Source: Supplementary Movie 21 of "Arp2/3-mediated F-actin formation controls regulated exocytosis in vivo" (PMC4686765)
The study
The authors film secretion in living third-instar Drosophila larval salivary glands, dissected and cultured ex vivo. The secretory cells hold large granules (normally 3–8 µm across) filled with mucin cargo, which fuse with the apical membrane facing the gland lumen. They use fluorescent markers, drugs and RNAi to test what actin and its regulators do in this process.

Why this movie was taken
It is part of the RNAi tests. Arp3, a component of the Arp2/3 complex that nucleates branched actin, is knocked down in the gland by RNAi. Lifeact-Ruby (red) reports F-actin; cargo and membrane are not shown. One panel, the full imaging field; Supplementary Movie 20 shows part of the same recording. Confocal, real-time imaging. The printed clock runs from 00:00:00 to 00:26:10, read as h:min:s (about 26 min; about 3.3 s per frame by calculation). Scale bar 5 µm. No structures are labelled in the frames.

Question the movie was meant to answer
Where is F-actin in secreting gland cells with reduced Arp3, and does its distribution around the granules change over time?

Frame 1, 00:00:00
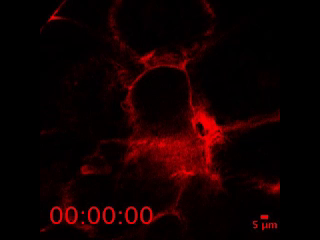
These are the large secretory cells of a third-instar Drosophila salivary gland, arranged around a lumen and normally packed with mucin-filled granules of 3–8 µm. A granule fuses with the apical membrane and opens to the lumen. In wild-type glands F-actin then coats the fused granule, and this coat, working with myosin, is thought to stabilise its membrane and help drive it to collapse and expel its cargo. Arp2/3 nucleates branched filaments, so knocking down Arp3 asks whether that coat still forms and remodels. Lifeact-Ruby reports only F-actin, so unfused granules and cargo cannot be seen.

At the start, F-actin lies mostly in cortical lines and broad sheets, so the knockdown has not abolished it; other nucleators or residual Arp3 could maintain these pools. The diffuse sheet below the centre is probably apical cortex cut obliquely. Beside it, dense F-actin surrounds a dark hollow roughly 6 by 10 µm, and a fainter ring of about 6 µm sits on a cortical line; both could be fused granules. A smooth, thin actin line bounds a dark domain some 40 µm wide, far larger than a normal granule: it may be a cell profile, dilated lumen or greatly enlarged compartment. One frame cannot show whether secretion is proceeding.

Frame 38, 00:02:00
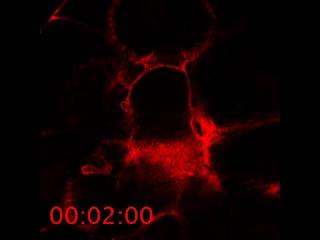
The F-actin-bounded compartments neither collapse nor disperse over these two minutes. The roughly 6 µm ring on the edge of the large domain keeps its size and becomes easier to resolve, while the hollow in the dense F-actin stays open, perhaps slightly narrower, as the actin above it thins. In wild-type glands a fused granule usually empties within a few minutes at most, so if these are fused granules they may be stalled with their actin still attached; two minutes is too short to decide. The ring at least shows that an actin shell can persist with Arp3 reduced, either through residual Arp2/3 or through linear nucleators such as formins.

The elongated body at lower left now has a continuous actin outline about 20 µm long, which could be joined granules or folded apical membrane. The broad sheet evens out and strengthens at its left corner, while the patch above the large domain fades. A slight focal drift could explain these changes as well as actin turnover. The large domain barely changes shape.

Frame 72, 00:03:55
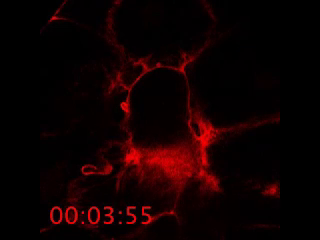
F-actin is concentrating around the small ring on the edge of the large domain: its wall thickens and brightens while its hollow shrinks, mostly in the second half of the interval. If this is a fused granule, it is probably constricting slowly, which weakens my suggestion that it had stalled. A plane sliding toward its cap would look similar.

On the arch of the same domain, a small actin bump becomes distinct by about 3:00 and sharpens into a compact spot. It may be a new actin patch or the edge of another fused compartment. Both structures bulge outward from the actin line, as fused granules would from apical membrane, so the domain is more likely lumen or a lumen-connected compartment than a cell profile, though no membrane marker confirms this.

The hollow in the dense F-actin persists. The elongated body keeps its length but gains a crisper outline, without collapsing. The sheet's margin retreats from the domain as fine strands appear below its left corner, from either cortical remodelling or focal drift.

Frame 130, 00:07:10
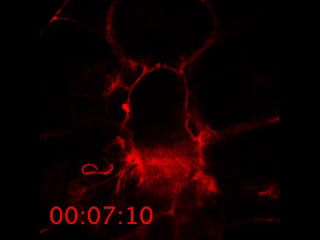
The small actin ring on the edge of the large domain closes: its hollow is nearly gone by about 5:00 and filled by 5:30, leaving a compact, intense body that is still present at 7:10. If this is a fused granule, the F-actin shell has probably contracted around it but not disassembled, so constriction can still occur with Arp3 reduced, perhaps through residual Arp2/3 or linear filaments with myosin. Closure does not prove cargo release. The adjoining actin line stays sharp as the ring closes, which makes focal drift less likely.

The hollow in the dense F-actin stays open and narrow while the surrounding actin thins, so it does not follow the same course. The elongated body keeps its length, but its filled end resolves into a thin, open hook, which favours folded membrane over joined granules.

Near the sheet's left corner, a curved actin cap brightens on a faint rounded outline only after 6:35. It could be recruitment to another compartment, but nearby outlines shift at the same time, so a change of plane remains possible.

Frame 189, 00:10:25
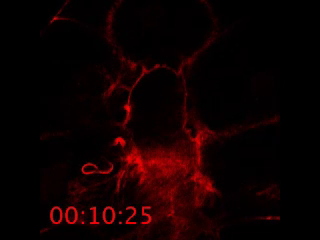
The compact F-actin body left by the closed ring is now shrinking into the edge of the large domain. It stays bulky until about 8:45, then becomes smaller and lies closer to the actin line, which is thicker just below it by 10:25. If this was a fused granule, its remnant is probably flattening into the apical cortex while its actin disassembles or merges with the cortical pool. Reduced Arp3 therefore need not block late remodelling here, although the process has taken several minutes.

The cap near the sheet's left corner strengthens steadily and bends into a thick arch by about 9:00, while the rest of its faint outline dims. Its persistence favours local F-actin accumulation over a focal shift, though on only one side of a possible compartment. The hollow in the dense F-actin narrows and its lumen-side wall kinks, so it is not static as I suggested. The elongated body's open hook closes into a loop without collapsing, while the sheet's F-actin spreads farther below it, perhaps partly through tissue drift.

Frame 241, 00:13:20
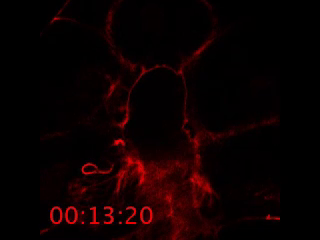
The remnant of the closed ring is being dismantled at the wall of the large domain. Its compact body weakens throughout, fastest from about 11:00 to 12:45, and by 13:20 only a faint smear is left on the cytoplasmic side of the actin line. The line just below brightens slightly as the body fades and curls outward, so some actin may pass into the apical cortex while the rest disassembles. If this was a fused granule, a slow F-actin cycle of closure and loss seems possible with Arp3 reduced, though cargo release and membrane integration remain unseen. Between smear and curl lies a dark, rounded space about 6 µm wide, perhaps a compartment with actin only on its lumen side.

The one-sided cap near the sheet flattens into a shorter, still intense arch without ever enclosing a ring, perhaps a compartment with a partial coat. The hollow in the dense F-actin keeps its kinked lumen-side wall while the actin outside it thins. The elongated body keeps its closed loop, but its other end uncurls and shortens.

The sheet's F-actin dims and its margin retreats steadily from the domain. Because a cell boundary beside the upper compartment sharpens over the same minutes, a tilt of the tissue could contribute alongside cortical thinning.

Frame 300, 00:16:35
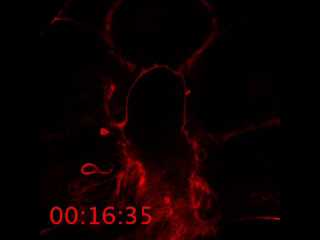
F-actin is now building at several separate sites around the large domain, so recruitment continues with Arp3 reduced. Beyond the wall that carried the first ring, a faint outline appears by about 14:15 and fills into an intense, compact body by 16:35. It could be a small fused compartment that is constricting, although its link to the lumen is not visible. On the opposite wall, a small bud emerges by 15:00 and brightens steadily. Below it, a thin ring of granule size, about 6–7 µm, is first traceable at about 15:45 and complete though faint by 16:35. It may be a newly coated fused granule, or one entering the plane.

A long, faint actin arc in the neighbouring cell now meets the outward curl of the wall, outlining a space roughly 10 by 25–30 µm against the lumen. It could be an enlarged compartment with a sparse coat, or folded apical membrane. The old ring's smear has almost faded where it lay, and the adjoining line gained no F-actin, which favours local disassembly over absorption into the cortex at this last stage.

The one-sided cap holds until about 14:25, then thins and breaks up by 16:00 without visibly closing around a compartment. The sheet dims and retreats further while the domain's outline beside it becomes continuous, which fits a shifting oblique cut through apical cortex better than actin loss alone. The elongated body's loop persists.

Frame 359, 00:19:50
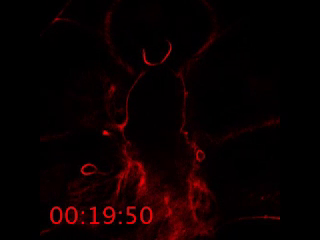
An enlarged compartment in the cell above the large domain's apex is probably acquiring an F-actin coat, built outward from its lumen side. One arm leaves the arch as a faint arc by about 17:00, a second follows by 18:00, and the resulting U brightens as its arms lengthen. By 19:50 it is an open cup nearly 20 µm wide, while the arch fades on either side of its base. The order fits other work on these glands, where apical F-actin clears before the fusion pore forms and actin is then recruited directionally onto the fused granule (PMC10038153). The width is far beyond a normal granule, but Arp3-knockdown glands filmed with a cargo marker in the same study hold cargo-filled compartments of 20–30 µm against the lumen. A membrane fold entering the plane is less likely but not excluded.

The thin granule-sized ring on the domain's wall brightens steadily and contracts slightly, with its hollow still open, which supports a newly coated fused granule. The compact body beyond the opposite wall loses about a third of its F-actin but stays intense, and the wall's bud weakens, suggesting local actin disassembly continues with Arp3 reduced. The elongated body's loop persists, but its tail dims.

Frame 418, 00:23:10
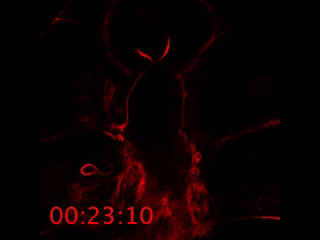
The F-actin cup at the large domain's apex is being redistributed rather than closed. One arm splays outward from about 21:00, the base narrows to a point and loses actin, and by 23:10 two thick, separate arms form a V over the apex. If this is a coat on an enlarged fused compartment, actin is probably clearing at the neck and accumulating on the flanks without encircling it, so I see no sign of effective constriction. A fold of apical membrane still fits.

The small ring on the domain's wall contracts to about 4 by 5 µm and its wall is brightest near 22:00. It then dims around a hollow that stays open, which suggests the coat disassembles before closure, unlike the first ring, while a new actin spot forms at its lumen-side base from about 22:50. A second, fainter ring becomes distinct beneath it from about 21:30, perhaps another fused granule acquiring actin.

On the opposite wall, the compact body dims to a small remnant by 22:10. A strand then runs from that remnant to the domain's edge between about 22:15 and 22:35, with a small loop at the edge that brightens. The compartment may be gaining or regaining contact with the apical membrane and recruiting fresh actin there, but the adjoining outline breaks up simultaneously, so membrane movement may contribute. The elongated body's tail reappears as a hook, so its earlier dimming was not lasting actin loss.

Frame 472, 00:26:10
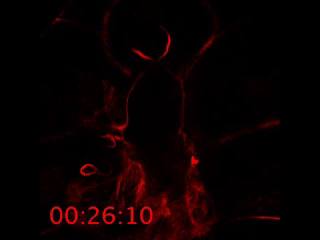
The small ring on the domain's wall loses its F-actin without closing. Its outer rim fades from 23:10 to about 25:00 around a hollow that stays open, while actin accumulates at its lumen-side base and forms an intense, compact body by 24:40 that remains at 26:10. Unlike the first ring, this coat does not fill its hollow. If it lay on a fused granule, the granule may have lost its coat, detached or collapsed at its base, or left the plane; in other Arp3-depleted glands, kiss-and-run and full collapse become more frequent (PMC10501449). The fainter ring beneath shrinks and dims to a trace by about 25:50 without condensing into a comparable body.

On the opposite wall, the strand shortens into a thick, intense bar at the domain's edge by about 24:20, then grows a thin hooked branch after 25:15. Recruitment therefore continues there, without forming a clear ring.

At the domain's apex, one arm lengthens and hooks inward from about 24:40, while the other stays splayed and the neck remains actin-poor. Actin may be spreading along an enlarged compartment, but it does not enclose or visibly squeeze it.

With Arp3 reduced, F-actin therefore still assembles and remodels, but unevenly: one small ring closed, another lost its coat while open, and larger structures keep partial or persistent actin. Without a control in this recording, I cannot assign that unevenness to Arp3 loss.

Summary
Salivary gland secretory granules fuse with apical membrane; in wild-type glands, F-actin and myosin then coat and squeeze them to expel mucin. With Arp3 reduced, F-actin still assembles, but unevenly. Around a roughly 40 µm domain, probably lumen, one granule-sized ring is present at 00:00, thickens by 03:55, closes by about 05:30 and is dismantled at the wall by 13:20–16:35. A second is first traceable at about 15:45, contracts and is brightest near 22:00. Its rim then fades around an open hollow by about 25:00, while a compact actin body forms at its lumen-side base.

Other actin never encloses a compartment. A one-sided cap strengthens from 07:10 and breaks up by 16:00. A cup nearly 20 µm wide grows outward from the domain's apex from 17:00 to 19:50, then separates into two arms with an actin-poor neck by 23:10. An elongated body becomes a loop by 10:25 and does not collapse. The broad actin sheet dims and retreats, partly perhaps from tissue drift.

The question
The movie answers this partly. F-actin lies in the cortex and apical sheets, as complete rings on some probable fused granules, and as partial caps or arms beside others. The distribution changes: the first ring thickens, fills and is dismantled (03:55, 05:30, 13:20), the second ring's actin shifts to its base without filling it (23:10, 26:10), and the large cup's actin shifts from its base to its flanks (19:50, 23:10). Larger structures keep open or persistent actin and show no effective squeezing. Without cargo or membrane markers I cannot prove these are granules or that they secrete. In the study's control recording some coats close within 2–3 min of appearing, though another stays open longer; here the first ring was open for over four minutes and the second for more than seven. That suggests slowing, but with so few rings, separate recordings and no knockdown measurement, neither the unevenness nor the surviving actin can be attributed to Arp3 level.

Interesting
First, the apical cup accumulates F-actin on two arms while its neck clears. It may be an enlarged compartment coated from the lumen side: Arp3-knockdown glands in the same study hold cargo-filled compartments of 20–30 µm. The arms could instead border a membrane fold. I am confident of the redistribution, moderately sure of its identity. Imaging Lifeact with membrane and cargo markers in three dimensions would decide.

Second, of two well-resolved small rings, one fills and the other loses its coat while open. Formin-built filaments with myosin and residual Arp2/3 might constrict a granule only sometimes; in other Arp3-depleted glands, kiss-and-run and full collapse replace much of the normal squeezing (PMC10501449). Confidence is low, with two rings. Following cargo and myosin on each coated granule in control and Arp3 RNAi glands, with formin inhibited or co-depleted, would test it.

Third, the elongated body's loop, about 10 by 7 µm, retains steady F-actin for over 15 minutes without collapsing. That steadiness also argues that bleaching does not explain the dimming elsewhere. It could be a stalled fused granule whose actin cannot contract, or stable folded apical membrane. Its persistence is clear; its identity is not. Luminal dye entry would test continuity with the lumen, and photobleaching would show whether its actin turns over.

